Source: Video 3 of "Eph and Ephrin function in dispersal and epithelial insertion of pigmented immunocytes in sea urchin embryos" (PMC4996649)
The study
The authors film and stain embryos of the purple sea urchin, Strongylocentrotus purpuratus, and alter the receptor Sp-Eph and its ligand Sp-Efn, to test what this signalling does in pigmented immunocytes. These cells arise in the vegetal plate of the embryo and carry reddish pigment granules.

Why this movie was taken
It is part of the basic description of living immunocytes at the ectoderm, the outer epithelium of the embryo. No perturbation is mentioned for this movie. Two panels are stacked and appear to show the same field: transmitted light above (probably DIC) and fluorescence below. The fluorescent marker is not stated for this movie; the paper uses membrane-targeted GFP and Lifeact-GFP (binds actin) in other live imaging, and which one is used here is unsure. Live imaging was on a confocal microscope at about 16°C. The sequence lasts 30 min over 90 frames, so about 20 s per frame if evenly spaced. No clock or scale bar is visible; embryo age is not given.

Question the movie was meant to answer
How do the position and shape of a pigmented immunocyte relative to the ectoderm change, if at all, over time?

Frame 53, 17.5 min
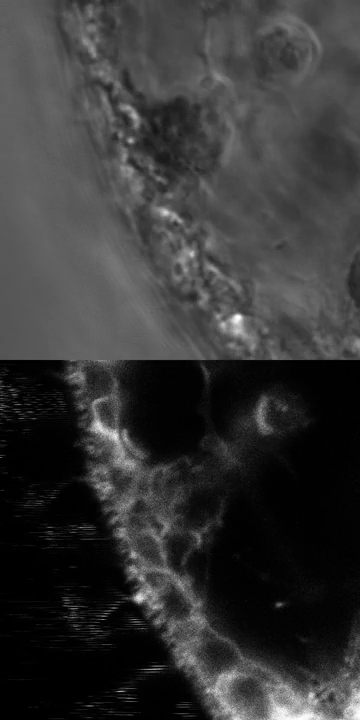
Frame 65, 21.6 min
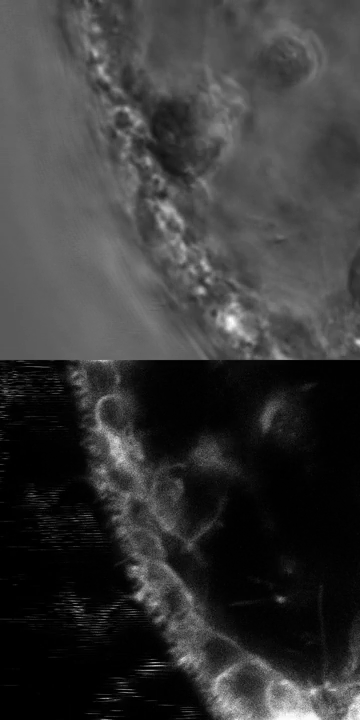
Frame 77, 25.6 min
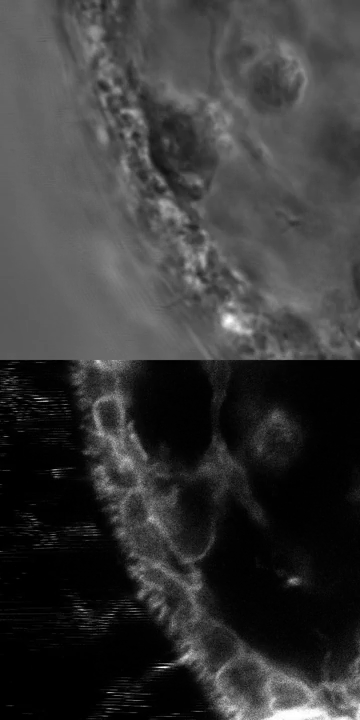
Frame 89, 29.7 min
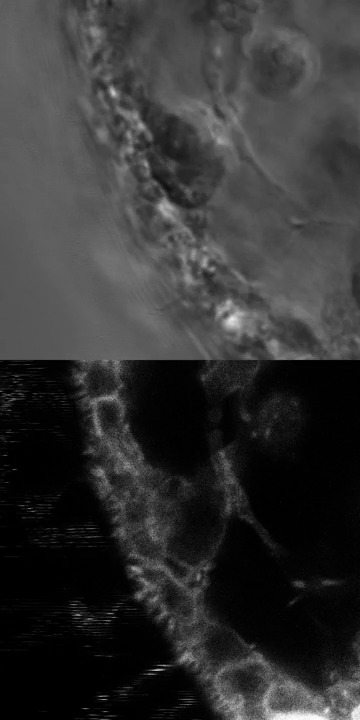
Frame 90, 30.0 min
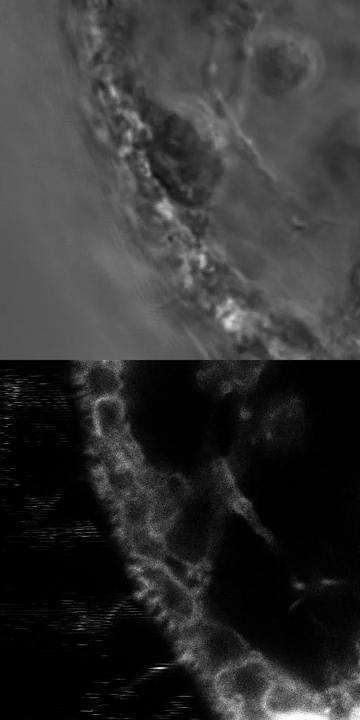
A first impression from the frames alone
Ectoderm cell corner projects toward the immunocyte around the time of contact, then the junction fills with small rounded membrane profiles. Seen: a small knob stands up from the basal ectoderm near the foot at 23.9-24.6 min, apparently before the margin clearly reaches it. The two are joined at 25.6-26.3 min. A strand encloses a small pocket at 27.3-28.0 min, and bright rounded profiles occupy the junction at 29.0-30.0 min. Inference: the ectoderm may take an active part in docking by protruding, or it may be pulled into a tent by an unseen strand. The late profiles could be interleaved protrusions, endocytosed membrane, or membrane transferred between the cells. Endocytosis of joined receptor and ligand is known for Eph/ephrin pairs in other systems, but nothing here shows that these proteins are involved.

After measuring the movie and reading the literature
Layer's corner peaks where a strand attached earlier
In one film of one sea urchin immune cell settling onto the embryo's outer layer, a corner of that layer rises, joins the cell and then fills with bright dots, but a strand from the cell had already reached that corner minutes earlier, so the film cannot show that the layer reached out first.

The tests that would decide who protrudes, two-colour labels and z-stacks, cannot be run on this film. A test that could be run, for a strand present as the corner rises, came out against in fluorescence and was ambiguous in DIC. Everything below rests on 1 docking event in 1 embryo. 

What is seen is solid. A peak stands on a basal ectoderm corner in frames 72-74, joins the foot of the immunocyte by frames 75-76, encloses small walled spaces, and is followed in frames 86-90 by bright round profiles. Two control stretches of the same ectoderm stay below 8 px while the peak reaches 16 px, then over 20 px once joined. The brightest profile lasts 4 frames. 

The first reader's order, corner before contact, needs narrowing. Looking back from frame 72, a filopodium rooted on the immunocyte is plain in frames 1-10 and 22-33 (22 of 22 frames). In frames 34-49 a strand crosses the whole sampled gap toward this corner in time-averaged images, above every empty-region control, although it passes threshold in only 1 of 16 single frames. By eye it meets the corner. A second process arrives in frames 54-62. So the immunocyte had touched this region before the corner peaked. 

But for frames 63-66 and 70-74 no fluorescent link was detected (0 of 4 and 0 of 5), and the corner had subsided by frames 64-65. A DIC line from foot toward corner is strong in 5 of 5 frames 70-74, yet also present when the corner was low, so it is not evidence of a pull. Strand presence and corner height are unrelated over the film: 48% of raised and 60% of flat frames. Neither a tent nor an active ectodermal protrusion is shown. I favour repeated immunocyte contact at a settled site, at about even odds, with active protrusion and a focus or tissue shift sharing the rest. 

The dots may be cut or folded processes. Membrane transfer by Eph/ephrin is known in vertebrate cells, but nothing here shows uptake or those proteins. 

I opened every figure of the source paper; none shows this film or such a corner. The paper already reports ectodermal processes carrying ephrin and proposes that immunocytes move among them. Reciprocal processes are shown with proper labels in Drosophila. What remains new is a descriptive order of contacts in one cell. Four other movies opened offered no comparable docking.

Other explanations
1. Ectoderm protrudes actively (about 25%). For: in frames 70-74 the peak stands with no fluorescent link detected (0 of 5); the paper shows Sp-Efn-bearing ectodermal processes. Against: contact had already occurred there, a DIC line is present, the peak is broad rather than a 0.1-0.2 um process. Test needed: membrane markers of different colour in the two cells; cannot be run. 
2. Focus or tissue shift, or a third cell, brings a ridge into plane (about 25%). For: one plane, hazy moving sheet, hazy bulge beside the corner in frames 75-82. Against: 2 control stretches stay low and the link persists from frame 75 to frame 90. Test needed: z-stack; cannot be run. 
Dots as endocytosed or transferred membrane (about 10%). For: one bright blob lasting 4 frames at a new contact. Against: no uptake seen, no Eph or ephrin label; bulb-ended processes occur elsewhere in this film. 
Dots as noise (under 5%): persistence and strength exclude it.

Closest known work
Nearest: PMC4996649 (source, opened). Same: this film, ectodermal processes presenting ephrin, immunocytes extending short processes, insertion. Left as new: the order of contacts at one corner (strand, second process, peak, walled pocket, bright dots), in one cell. PMC9203819 (opened, passages): in Drosophila, source and recipient cells extend processes that guide each other by ligand-receptor contact. Same: contact from both sides as an idea. Differs: two-colour labels and ablation show who protrudes, which this film cannot. PMC6781437 (opened, passages): Eph/ephrin trogocytosis transfers membrane patches between cells; differs in cells and in having labelled proteins. PMC2963794 (abstract only): mesenchymal cells enter Drosophila tubule epithelium using polarity cues from neighbours; corner peaks not mentioned in the abstract.

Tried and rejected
My earlier claim that a thin link 'very probably' existed while the peak stood: withdrawn. Fluorescence finds none in frames 63-66 or 70-74, while the same detector finds the filopodium in 22 of 22 frames of 1-10 and 22-33. Caveat: for faint strands single-frame detection is poor (1 of 16 in frames 34-49) and only averaging recovers them; the average of frames 70-74 also finds no strand at the former position, but an inner path (x 186-198) of 0.044 is just over its 95% level of 0.039, chiefly as the foot arrives. The straight averaging test fails on the moving strand in frames 22-33 (-0.013), so it is blind to moving links. Height driven by strand strength: no support. General tissue unevenness: rejected by 2 control stretches. Duplicate frames: none. Drift in frames 72-90: about 1 px. Dots as noise: rejected.

